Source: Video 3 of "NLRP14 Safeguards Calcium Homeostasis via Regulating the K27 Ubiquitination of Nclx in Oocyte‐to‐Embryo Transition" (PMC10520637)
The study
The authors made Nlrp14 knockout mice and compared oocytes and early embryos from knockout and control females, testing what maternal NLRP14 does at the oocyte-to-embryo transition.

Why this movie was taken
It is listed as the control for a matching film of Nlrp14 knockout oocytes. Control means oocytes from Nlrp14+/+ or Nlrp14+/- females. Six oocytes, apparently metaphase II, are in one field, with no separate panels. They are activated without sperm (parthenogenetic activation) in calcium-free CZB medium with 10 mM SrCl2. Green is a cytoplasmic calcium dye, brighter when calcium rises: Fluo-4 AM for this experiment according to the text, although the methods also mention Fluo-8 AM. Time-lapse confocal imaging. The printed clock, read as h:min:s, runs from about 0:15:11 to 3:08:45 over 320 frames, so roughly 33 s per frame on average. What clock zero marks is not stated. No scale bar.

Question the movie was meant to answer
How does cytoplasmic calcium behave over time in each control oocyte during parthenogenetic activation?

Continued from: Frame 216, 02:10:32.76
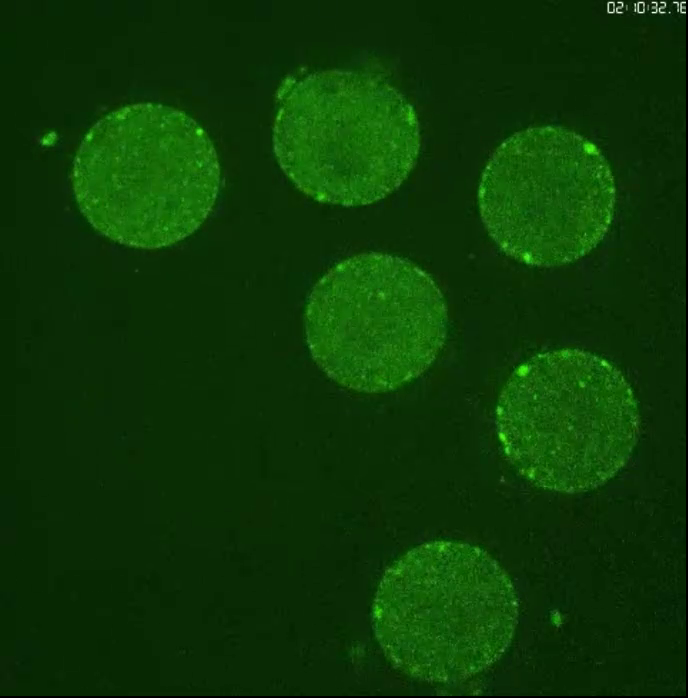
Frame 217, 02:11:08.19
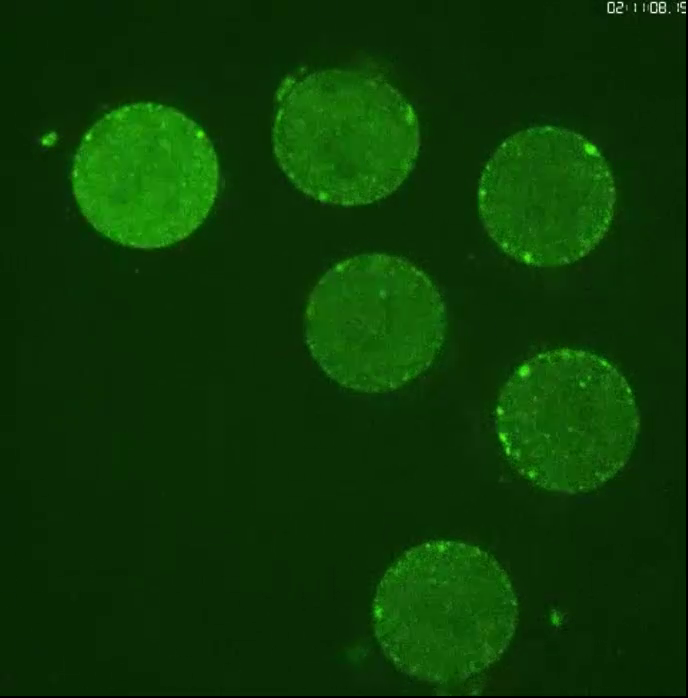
The left egg has fired another calcium release while the central egg finishes clearing its own. The left egg's dye signal jumps by nearly half throughout the cytoplasm within 35 s, as regenerative IP3R1 opening would produce. The signal is already almost even, so any wave has crossed between frames. The egg's last strong flare began about 26.5 min ago, an upper limit given the clock gaps, and its stores evidently still hold enough calcium to fire after nearly two hours on record without an external supply.

The central egg falls further in this step than over the preceding minute, to just above its resting level, so release has probably ended and SERCA-driven reuptake now dominates. The decay is thus two-phased, a slow decline and then a rapid drop, as if leftover release through IP3R1 had been holding the signal up until the channels shut. The four quiet eggs hold steady, which makes both the rise and the fall egg-specific.

The top egg's inner dark patch and hazy neighbouring body persist, adding no new evidence for a pronucleus or polar body.

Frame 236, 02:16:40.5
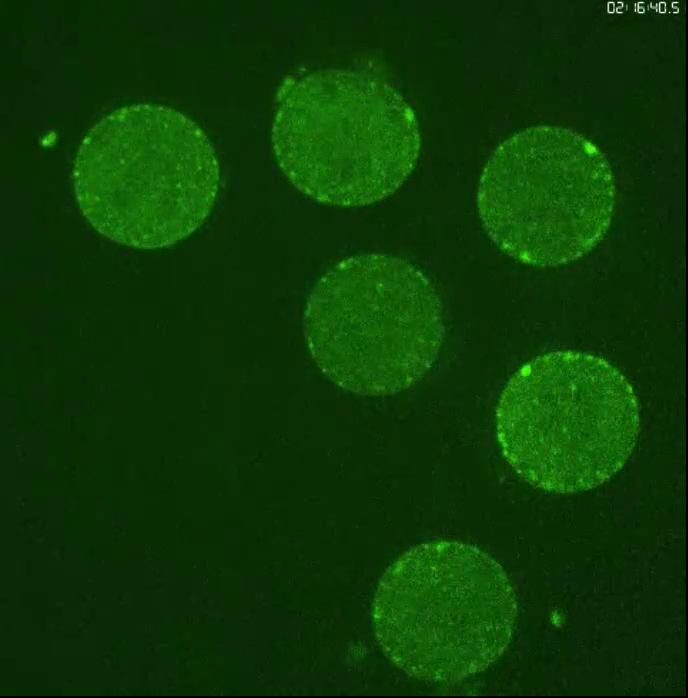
The left egg recaptures its calcium and the lower-right egg, the least active so far, then releases its own. The left egg's dye signal is still raised after about 1 min 9 s but back at baseline by about 1 min 42 s, matching its decline after the 1:44 flare, so its reuptake, probably mainly by SERCA, has not slowed.

The lower-right egg stays low until 2:13:56, brightens throughout its cytoplasm by 2:14:28, and is about halfway back to baseline two minutes later. In proportion to its resting signal, its rise of nearly one half equals the left egg's, so its release is not weaker. It is its first flare in the frames seen since about 1:06, though clock gaps could hide others. Its quietness therefore did not mean that its stores or IP3R1 had failed. It may need longer to reach threshold, perhaps from slower strontium entry or store refilling.

The other four eggs show no spike. The top egg's inner dark patch is hardly visible now, so it remains unidentified.

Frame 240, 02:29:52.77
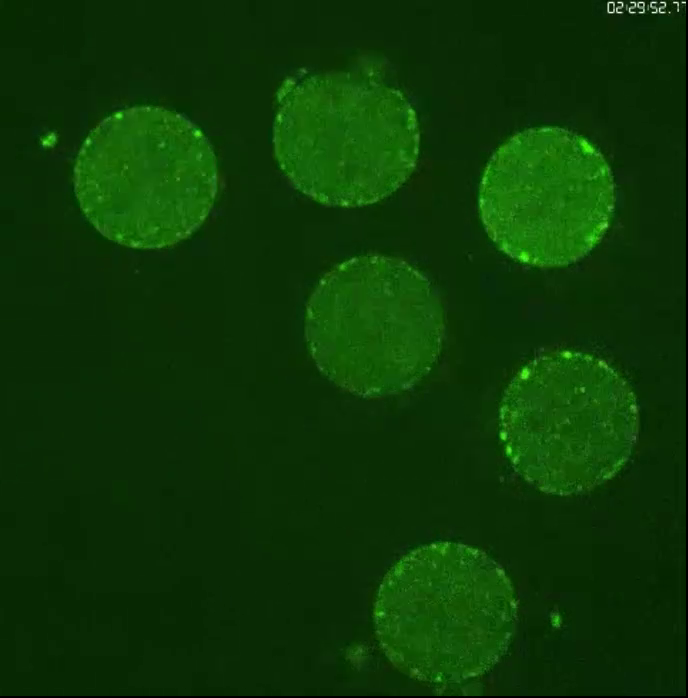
The left egg has fired and recaptured its calcium again, and the upper-right egg is now releasing. The clock skips 11 minutes, by which time the left egg's dye signal is high throughout. It falls to near baseline within the next 2 min 14 s, much as after its last two flares, so reuptake, probably mainly by SERCA, still keeps pace. Its last rise began at most about 17 min before this one, compared with the 26.5 min I gave earlier as an upper limit. Its cycle is therefore not clearly slowing as stores go without external calcium, although a spike may have been missed in the earlier gap.

The upper-right egg goes from low to bright in the same 2 min 14 s, an opposite change that again favours egg-specific triggers. The lower-right egg returned to baseline during the skip, so its late rise was a true transient.

The top egg's outline looks flatter beside the hazy body, which fits a polar body pressing there but does not prove extrusion.

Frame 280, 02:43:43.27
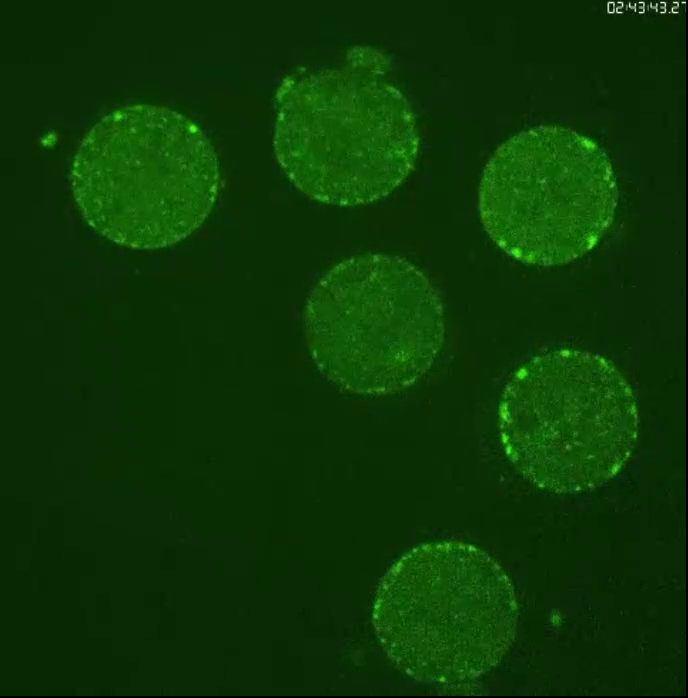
The eggs release and recapture calcium in a staggered sequence, ending with the upper-right egg. That egg is back near baseline by 2:32:05. The lower-right egg fires first, at 2:34:52, then the bottom at 2:37:04, the top at 2:38:43, the central at 2:39:49 and the upper-right at 2:42:37. Each recovers within about two to three and a half minutes, and the upper-right egg is already part-way down. The left egg shows no spike. One egg starting a minute or two after another resembles a relay, but the eggs do not touch and the order differs from earlier rounds, so separate cycles remain the simpler explanation.

The upper-right egg's latest rises are about 13–15 min apart, so its stores refill enough to fire, probably through SERCA, even this late. The central egg's outline again deforms slightly as its calcium falls.

The body at the top egg's cortex becomes more distinct and rounded, brightens by about a third with that egg's flare and dims with its recovery, while medium on the egg's opposite flank does not change. It probably shares cytoplasm with the egg, as a second polar body still joined to it would. No constriction is seen, and refocusing could contribute to its sharpening. The bottom egg's candidate body has faded to a trace, leaving its identity open.

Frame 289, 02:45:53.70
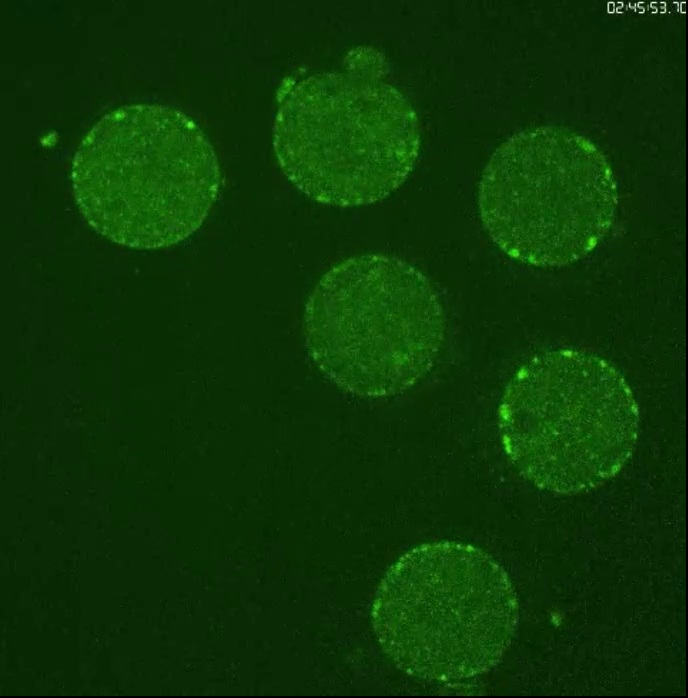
The upper-right egg recaptures the calcium it had just released: its dye signal eases by 2:44:16, drops to baseline within the next 32 s and stays there to 2:45:53. Its release has lasted just over two minutes from its rise at 2:42:37, as in its earlier flares. IP3R1 channels have presumably closed, letting SERCA and perhaps efflux dominate, and clearance in this egg still works as fast this late in the record as it did in the first hour.

The other five eggs show no release; each stays level, including the left egg, which has been quiet since its flare at 2:27.

The body on the top egg looks rounder and better defined, fitting a second polar body, though refocusing could sharpen it. A small dark spot near the lower-right egg's cortex is clearer too, its dye signal about half that of the cytoplasm around it; it could be a spindle region or early pronucleus, but nothing labels chromatin.

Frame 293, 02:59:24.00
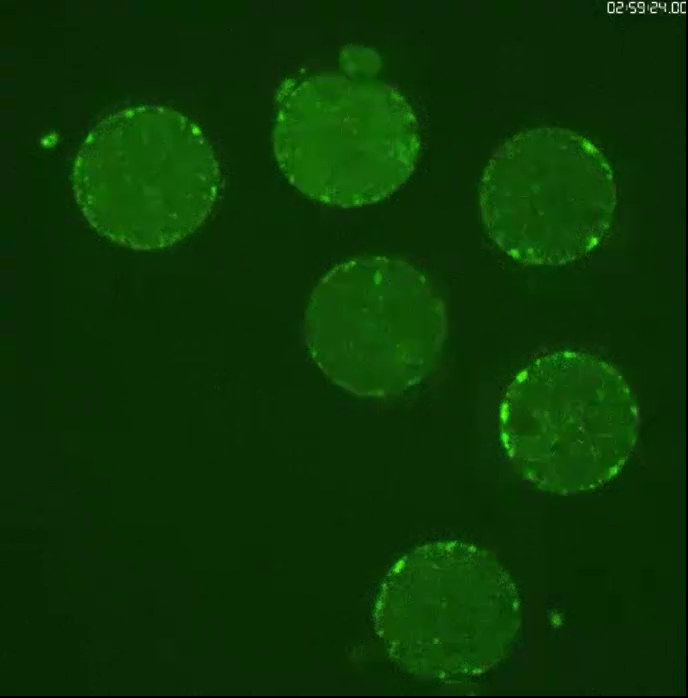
The central and lower-right eggs clear calcium releases as the top egg begins another, so independent oscillation continues almost three hours into the record. The clock skips over 11 minutes, by which point dye signal is already high throughout the central and lower-right eggs. Both are at baseline 2 min 16 s later, while the top egg has brightened evenly. The top egg's last rise was about 18–21 min before; the central and lower-right eggs fired somewhere within the skip, after at most about 17 and 22 min. SERCA has probably reloaded all three stores enough for IP3R1 to fire again, though further spikes may be hidden in the skip. The left, upper-right and bottom eggs show no spike.

The body on the top egg stays rounded and now joins it at a narrow contact, strengthening the second polar body reading, although its pinching-off was not recorded. The lower-right egg's dark spot persists and stands out more, about a seventh of the egg's width, fitting an early pronucleus or organelle-poor region.

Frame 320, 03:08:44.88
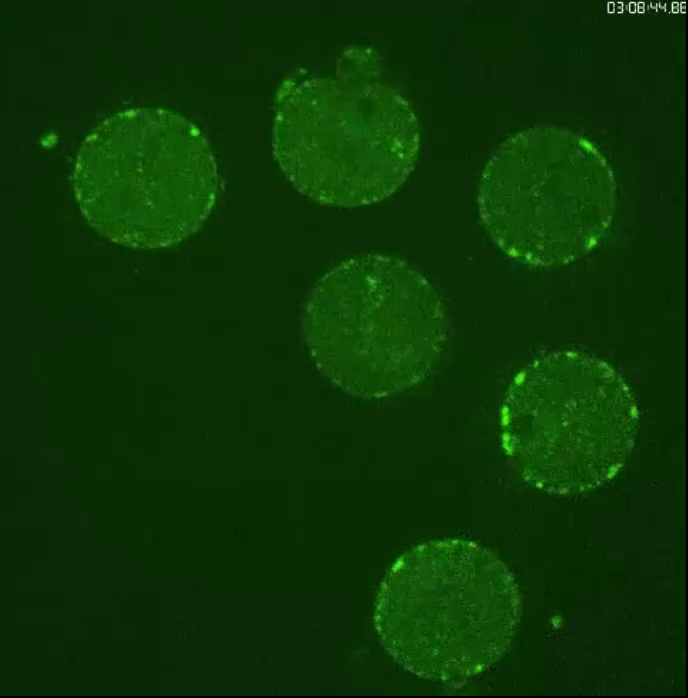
The eggs are still taking turns releasing calcium as the record ends. The top egg recaptures its release by about 3:01:35. The left egg fires at 3:04:20 and is back at baseline just over two minutes later. The upper-right egg rises at 3:05:59 and the bottom egg at 3:07:04; the upper-right has recovered fully and the bottom egg nearly so. The central and lower-right eggs show no spike. These late rises are still about one and a half times the resting signal or more, as large in proportion as the early ones, so after almost three hours on record without external calcium the stores still fire and refill, probably through IP3R1 and SERCA with strontium's help.

The body on the top egg dims slightly along with the egg's calcium, again suggesting that they share cytoplasm. A dark round patch now lies just beneath it. That pairing fits a second polar body beside a forming pronucleus, and so exit from meiosis II, but without chromatin labelling it remains unproven. The lower-right egg's dark spot also persists, and fainter, similar spots lie in the left and upper-right eggs, so early pronuclei may be forming in several eggs.

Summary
Calcium release in these eggs is regenerative. Strontium probably sensitises IP3R1, so released calcium opens more channels until release shuts off and SERCA refills the stores. All six eggs were quiet at 15–19 min. Four were strongly raised by 30:50, and all four were clearing by 33:06 as the bottom egg rose; resting signal had by then lifted by about 20–30%, which fits strontium entering. All six then fired between 35:20 and 40:22 and went on to largely separate schedules. Rises filled the cytoplasm within one step of about 33 s, and recovery took about 1.7–3.4 min. Spiking slowed: nine rises in the well-sampled quarter-hour after 33 min, but only four to six in each later one. Spike height relative to resting signal did not fall, and flares continued until 3:07, so the stores were still refilling without external calcium, probably helped by strontium. By the end the top egg carried a rounded body above a dark patch. This fits a second polar body and forming pronucleus, and so exit from meiosis II, but no extrusion was recorded and chromatin was unlabelled.

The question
Control eggs show repeated, transient, mostly asynchronous calcium rises that persist for almost three hours, each returning to or near baseline. The frames catch about seven releases in the left, central and bottom eggs, eight in the top, nine in the upper-right and five in the lower-right. These are minimum counts, because some eleven minutes between each recorded stretch hold at most one time point. They are broadly in line with about seven spikes in two hours reported for mouse eggs in 10 mM strontium (PMC7846092). Intervals measured without a gap are 7.7–9.4 min early on and 15 min in the bottom egg from 1:03 to 1:18; longer apparent intervals may hide spikes. Wave origin and absolute calcium cannot be read: waves cross between frames, loading varies, and strontium may also bind the dye. Nothing here shows how knockout eggs differ.

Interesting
The central egg changes shape after its spikes: its outline widens by a few per cent along one axis one to three minutes after each well-sampled rise from 1:16 on, then rounds up again. The top and upper-right eggs deform more weakly, the left egg hardly at all. A calcium-triggered actomyosin contraction is likely. Imaging cortical actin and myosin, with and without a myosin inhibitor, would test it.

Bright cortical spots become larger and patchier, most strikingly in the lower-right and upper-right eggs, while resting cytoplasmic signal dims after about 1:30. Dye may be moving into vesicles, endoplasmic reticulum or mitochondria, or these compartments may hold more calcium or strontium; bleaching may add to the dimming. Organelle markers and unactivated, dye-loaded eggs would help.

Only the top egg ends with a well-formed attached body, although all six eggs oscillated. It brightens and dims with the egg's own spike near 2:39, so it probably shares cytoplasm, as a polar body still joined to the egg would. Late dark spots also appear in the lower-right egg and, more faintly, in the left and upper-right eggs. Other polar bodies may lie out of focus. Z-stacks with DNA and tubulin labels would test both.

Four eggs fired within about two minutes near 1:36. Shuffling each egg's spike times within the recorded stretches gives such a cluster in about 7% of trials, so chance remains plausible, but a shared disturbance could trigger eggs with refilled stores. Continuous imaging of more eggs, and deliberate brief disturbances, would separate these.

